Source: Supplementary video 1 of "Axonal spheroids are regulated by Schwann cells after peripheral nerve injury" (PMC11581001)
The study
The authors cut the posterior lateral line nerve of living, anaesthetised 3-day-old zebrafish larvae with a laser, film the injured axons, and study axonal spheroids (bubble-like swellings that form along degenerating axons) and whether their surroundings affect them.

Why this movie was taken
It is part of the basic description of individual spheroids in the living animal. Neurons express the calcium sensor HuC:GCaMP6s, which shows calcium and spheroids; here signal appears dark on a pale background. There is one panel and no second marker. Imaging was by spinning disk confocal, 40x water objective, 1 µm slices, normally shown as maximum projections; analysed regions lay 150 to 250 µm distal to the cut. The clock (h:mm:ss) runs from 01:10:00 to 01:35:30, probably time after injury; 18 frames, consistent with 1.5 min intervals. Scale bar 10 µm. The caption mentions an arrowhead marking a spheroid.

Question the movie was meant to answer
What happens over time to the size, shape and signal of an individual spheroid after the nerve is cut?

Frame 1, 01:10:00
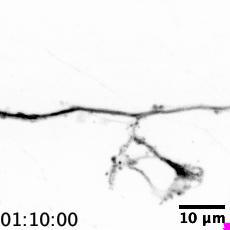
The filmed tissue is the far side of a severed sensory nerve. Posterior lateral line neurons keep their cell bodies in a ganglion near the ear and send axons along the trunk. Branches of these axons end beneath the hair cells of neuromasts, carrying water-motion signals to the brain. The strand along the trunk is only about 1 to 1.5 µm wide, whereas the nerve spans about 3 to 6 µm in another recording from this study, so it is probably one axon or a few; others may be too dim to see. The side branch opening into a loose, basket-like arbor is probably a neuromast terminal, although hair cells are unlabelled and HuC marks other neurons too.

The cut deprives these axons of supplies from the soma. In other systems, loss of the survival factor NMNAT2 then activates SARM1, NAD⁺ collapses, calcium enters and the membrane loses integrity (order after SARM1 activation: PMC8612704). The experiment asks how one spheroid behaves during this process.

At 70 minutes, probably counted from injury, degeneration looks uneven. The main strand is still continuous, while its branch is thin and beaded, with round swellings of about 1 µm on the stalk and among the terminals, and two more beside the strand. These are probably early spheroids. GCaMP6s is strong in the strand and in one thick terminal process, but brightness combines calcium with axon volume, so a single frame cannot show that calcium has risen. Some beading could also be normal varicosities.

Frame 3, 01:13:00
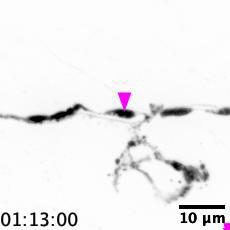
The axons in the main strand now fragment abruptly, and the marked spheroid forms as part of that event. At 01:11:30 the strand is already lumpy but still continuous, and its total GCaMP6s signal is about 20% higher than at 01:10:00, with the largest gain, over 40%, across the branch point; the arbor hardly changes. Local pooling would not raise the total, so calcium is probably climbing, although cytoplasm could also have flowed in from outside the view.

Ninety seconds later the axons have gathered into spindle-shaped swellings, with only thin strands or apparent gaps between them. The marked spheroid is about 6 µm long and 2 µm wide, with a similar one just across the branch point, so this is a segment-wide collapse rather than one local bulge. Cytoplasm has probably been squeezed from the narrowing stretches into the swellings. In other degenerating axons, calcium-activated calpains cut the cytoskeleton, and membrane tension can then pearl an unsupported tube. Links too thin to detect may persist, and each swelling could combine several axons.

The terminal arbor keeps its outline while its thick process breaks into clumps, so strand and branch are now degenerating together.

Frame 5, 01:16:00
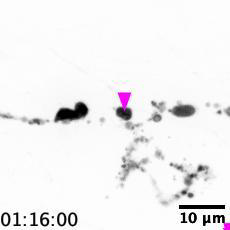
The axon fragments are now separating and rounding into individual spheroids. By 01:14:30 the strands flanking the marked spheroid have broken into small vesicles, and by 01:16:00 its tapered ends have pulled in, leaving a body about 3.6 by 2.9 µm. Its total GCaMP6s signal changes by only about 5%, so it keeps its contents and this looks mainly like rounding: membrane tension probably draws in a tube whose cytoskeleton no longer holds it straight.

Its retained GCaMP6s suggests that the membrane resealed. The signal becomes patchier and somewhat weaker, and the spheroid across the branch point pales more as it widens, while the larger two-lobed neighbour stays intense. Such differences fit separate compartments, but falling calcium, dilution or reporter loss could each cause the paling. The bright neighbour also gathers in its long tail, leaving thin debris behind.

The terminal arbor breaks into granules. A round swelling about 2.5 µm wide at its edge appears by 01:14:30 and is gone 90 seconds later, possibly ruptured, though it could have fragmented or moved.

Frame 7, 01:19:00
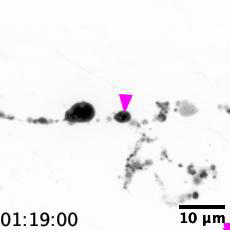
The spheroids now follow separate courses, which supports the idea that they are sealed compartments. The one across the branch point has been paling since 01:14:30: it has lost about a quarter of its total GCaMP6s signal by 01:17:30, then loses almost two thirds of the remainder within 90 seconds while rounding to about 4 by 3 µm. Its estimated volume does not rise over that step, so dilution does not explain the drop. Either its calcium fell, or its membrane became leaky and reporter escaped; in cultured mouse axons, calcium entry precedes loss of membrane integrity (PMC8612704). Acidification, for example after engulfment, could also dim GCaMP6s. The body stays visible, so it has not disintegrated.

The bright two-lobed neighbour becomes one blunt body about 6.5 µm long as one lobe grows at the other's expense. The lobes therefore probably shared cytoplasm, with membrane tension pulling them together. It also swells: its projected area grows, whereas rounding alone would shrink it, and its estimated volume is up by about half since 01:16:00. Water has probably entered, unless the body began flattened in depth. Its signal is too dense to reveal calcium changes.

The marked spheroid smooths into an oval of about 3.6 by 2.5 µm and keeps its signal. Small pale spots inside it are probably organelles or vacuoles that exclude the reporter. The terminal debris persists as granules and clumps.

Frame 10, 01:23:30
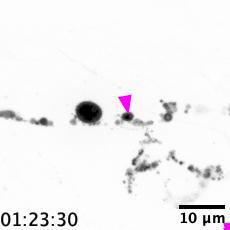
The marked spheroid now shrinks, after several minutes at nearly constant size. It stays about 3.6 by 2.7 µm until 01:20:30, then tilts and contracts to about 2.6 by 2.0 µm by 01:23:30, losing more than half its estimated volume and about half its total GCaMP6s signal. Its core stays about as bright as before, whereas water loss alone should have concentrated the reporter. It probably loses cytoplasm too, perhaps by shedding vesicles or being nibbled by an unlabelled phagocyte. No bud is clearly seen leaving, and dimming edges could exaggerate the shrinkage.

The pale spheroid instead turns ragged and mottled by 01:20:30 and is close to background by 01:22:00, leaving a faint ghost only about 3 by 2 µm at 01:23:30. Losing both signal and smooth outline favours a failing membrane, though very low calcium or acidification could add to the fading.

The large neighbour keeps swelling until 01:20:30, to about 1.7 times its estimated volume at 01:16:00, then holds nearly steady as a rounded body of about 5.8 by 4.9 µm. It stays intense, as expected if water has inflated a compartment whose membrane still holds. The terminal arbor breaks into more widely separated clumps, and its outer loop nearly vanishes, so GCaMP6s is lost there too.

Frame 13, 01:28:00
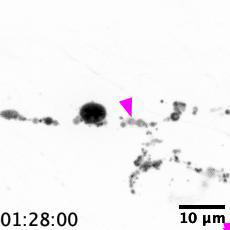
The marked spheroid now loses most of its GCaMP6s signal and ends as a pale remnant. Its dense core weakens by 01:25:00 and is nearly gone by 01:26:30; by 01:28:00 a body about 2 µm wide is as pale as the vesicles beside it. Its outline shrinks far less than its signal drops, so the contents probably changed more than the compartment. Bleaching is unlikely, because nearby fragments stay strongly labelled. Reporter leaking through a failing membrane fits best, although falling calcium or acidification inside a phagocyte could look similar. The shrinkage before this loss may have been an early stage of the same failure.

The other pale spheroid went through this drop several minutes earlier, and its faint ghost is now only a streak. Fragments of one nerve thus seem to fail on their own schedules. The large neighbour stays dense at nearly constant size, with small vesicles along its edge, so its membrane is probably still sealed. In the terminal arbor, granules persist while the outer loop fades further.

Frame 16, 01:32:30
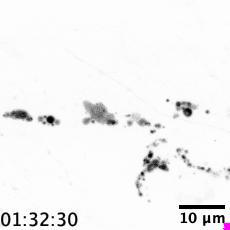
The large neighbouring spheroid now fails too, paling and then deforming over about three minutes. At 01:29:30 it is still dense, though paler and bulging on one side. By 01:31:00 it has lost at least a quarter of its GCaMP6s signal intensity while its projected area has changed little. By 01:32:30 it has lost about half, and it has become a pale, angular body about 8 to 9 µm long with a pointed extension. A sealed body under membrane tension should stay round, so the membrane probably became leaky and slack. The extension suggests that something also pulled or squeezed it, perhaps an unlabelled phagocyte, in which acidification could dim the reporter. A calcium fall alone would not explain the new shape. Because its signal was too dense for the display, the real loss may be larger and may have begun earlier.

The marked spheroid fades to a faint ghost. In contrast, several surviving nerve fragments and the main terminal clump gain total signal, by roughly 15 to 40% since 01:28:00, while a small vesicle near the branch stays unchanged. Higher calcium could explain this; condensation should mainly concentrate signal, although sharper focus may contribute. Nearby fragments therefore still follow different schedules.

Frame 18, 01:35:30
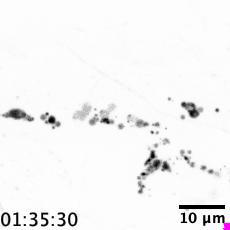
The failed large spheroid now breaks apart. Between 01:32:30 and 01:34:00 its extension reaches about 2 µm farther out and swells into a lobe, joined to the body by a narrow bridge, while the dense vesicles beside it move about 0.5 µm or less. By 01:35:30 the bridge is gone and two irregular pieces, each about 4 µm long, lie roughly 2 µm apart; the distance between their centres has grown by only about 1 µm in this last step. Much of the signal loss thus came before fragmentation, as expected if a leaky, slack membrane can no longer hold a round shape. The stretching is local rather than shared drift, so something probably pulled or squeezed the remnant. An unlabelled Schwann cell or leukocyte is a candidate: another recording from this study is captioned as showing spheroids inside Schwann cell cytoplasm, and leukocytes are needed for timely removal of this nerve's axon debris (PMC3780720). The dense vesicles are probably still sealed, having outlasted the body beside them.

The marked spheroid is now barely detectable: it rounded, shrank, paled and then nearly vanished within about 23 minutes of forming. Elsewhere, beaded terminal processes resolve into separate, rounder granules, and surviving fragments of the nerve keep their GCaMP6s signal, so failure remains fragment-specific.

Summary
Lateral line axons depend on supplies from their somata; in other systems, losing these triggers NAD⁺ depletion, calcium entry and loss of membrane integrity (PMC8612704). Here a strand of probably one or a few axons was continuous at 01:10:00, while its probable neuromast branch was already beaded. The strand gained about 20% GCaMP6s signal by 01:11:30 while still continuous, probably a calcium rise, and by 01:13:00 had collapsed into spindle-shaped swellings. The branch broke up over the next few minutes. By 01:16:00 the marked swelling had rounded into a spheroid, probably as membrane tension drew in resealed, unsupported tubes.

The spheroids then failed separately. One across the branch point paled from 01:14:30, lost most of its GCaMP6s signal by 01:19:00 and turned ragged. The marked spheroid shrank by 01:23:30 and lost most of its signal by 01:28:00. The large neighbour fused its two lobes, swelled to about 1.7 times its volume between 01:16:00 and 01:20:30, stayed dense until 01:29:30, then paled, deformed and split by 01:35:30. Smaller nerve fragments and terminal granules remained labelled. Membrane leakage probably explains the signal losses, but falling calcium or acidification within a phagocyte could contribute.

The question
The movie answers this clearly for visible size and shape, but only partly for signal. The marked spheroid appears at 01:13:00 as a spindle about 6 by 2 µm, rounds to about 3.6 by 2.9 µm by 01:16:00, and stays near that size until 01:20:30. It shrinks to about 2.6 by 2.0 µm by 01:23:30, with about half its total signal gone but its core still bright, pales between 01:25:00 and 01:28:00, and is barely detectable at 01:35:30. Rounding thus comes first, then shrinkage, then paling. GCaMP6s alone cannot separate calcium from reporter content, and fading edges make late sizes uncertain. Its neighbours followed different courses, so one spheroid is not a general rule.

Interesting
First, the order of failure differs: the marked spheroid shrinks before paling, whereas the large neighbour swells, holds, and starts to pale at nearly constant area. This could mean gradual content loss versus osmotic swelling and rupture. In cultured mouse axons, injured spheroids also enlarge and then rupture (PMC7508847). Confidence is high that the courses differ, moderate for the large body's timing because its signal exceeds the display, and low for the mechanism. A calcium-insensitive cytosolic marker, a membrane marker and an extracellular dye would test it.

Second, the paling large remnant stretches by about 2 µm and splits, while nearby vesicles move less. A phagocyte may be pulling it apart; confidence is moderate to low. Labelled Schwann cells, macrophages and keratinocytes, with engulfment blocked, would test this.

Third, between 01:28:00 and 01:35:30 several surviving nerve fragments and the main terminal clump gain roughly 20 to 30% in signal, while a small vesicle near the branch stays constant. This argues against bleaching as the main cause of fading elsewhere and against a display-wide change. They may be taking up calcium late, perhaps before their own failure, and condensing as well. Confidence is moderate in the change, though focus could contribute, and low in the cause. Ratiometric calcium imaging with full z-stacks and longer recording would distinguish these.

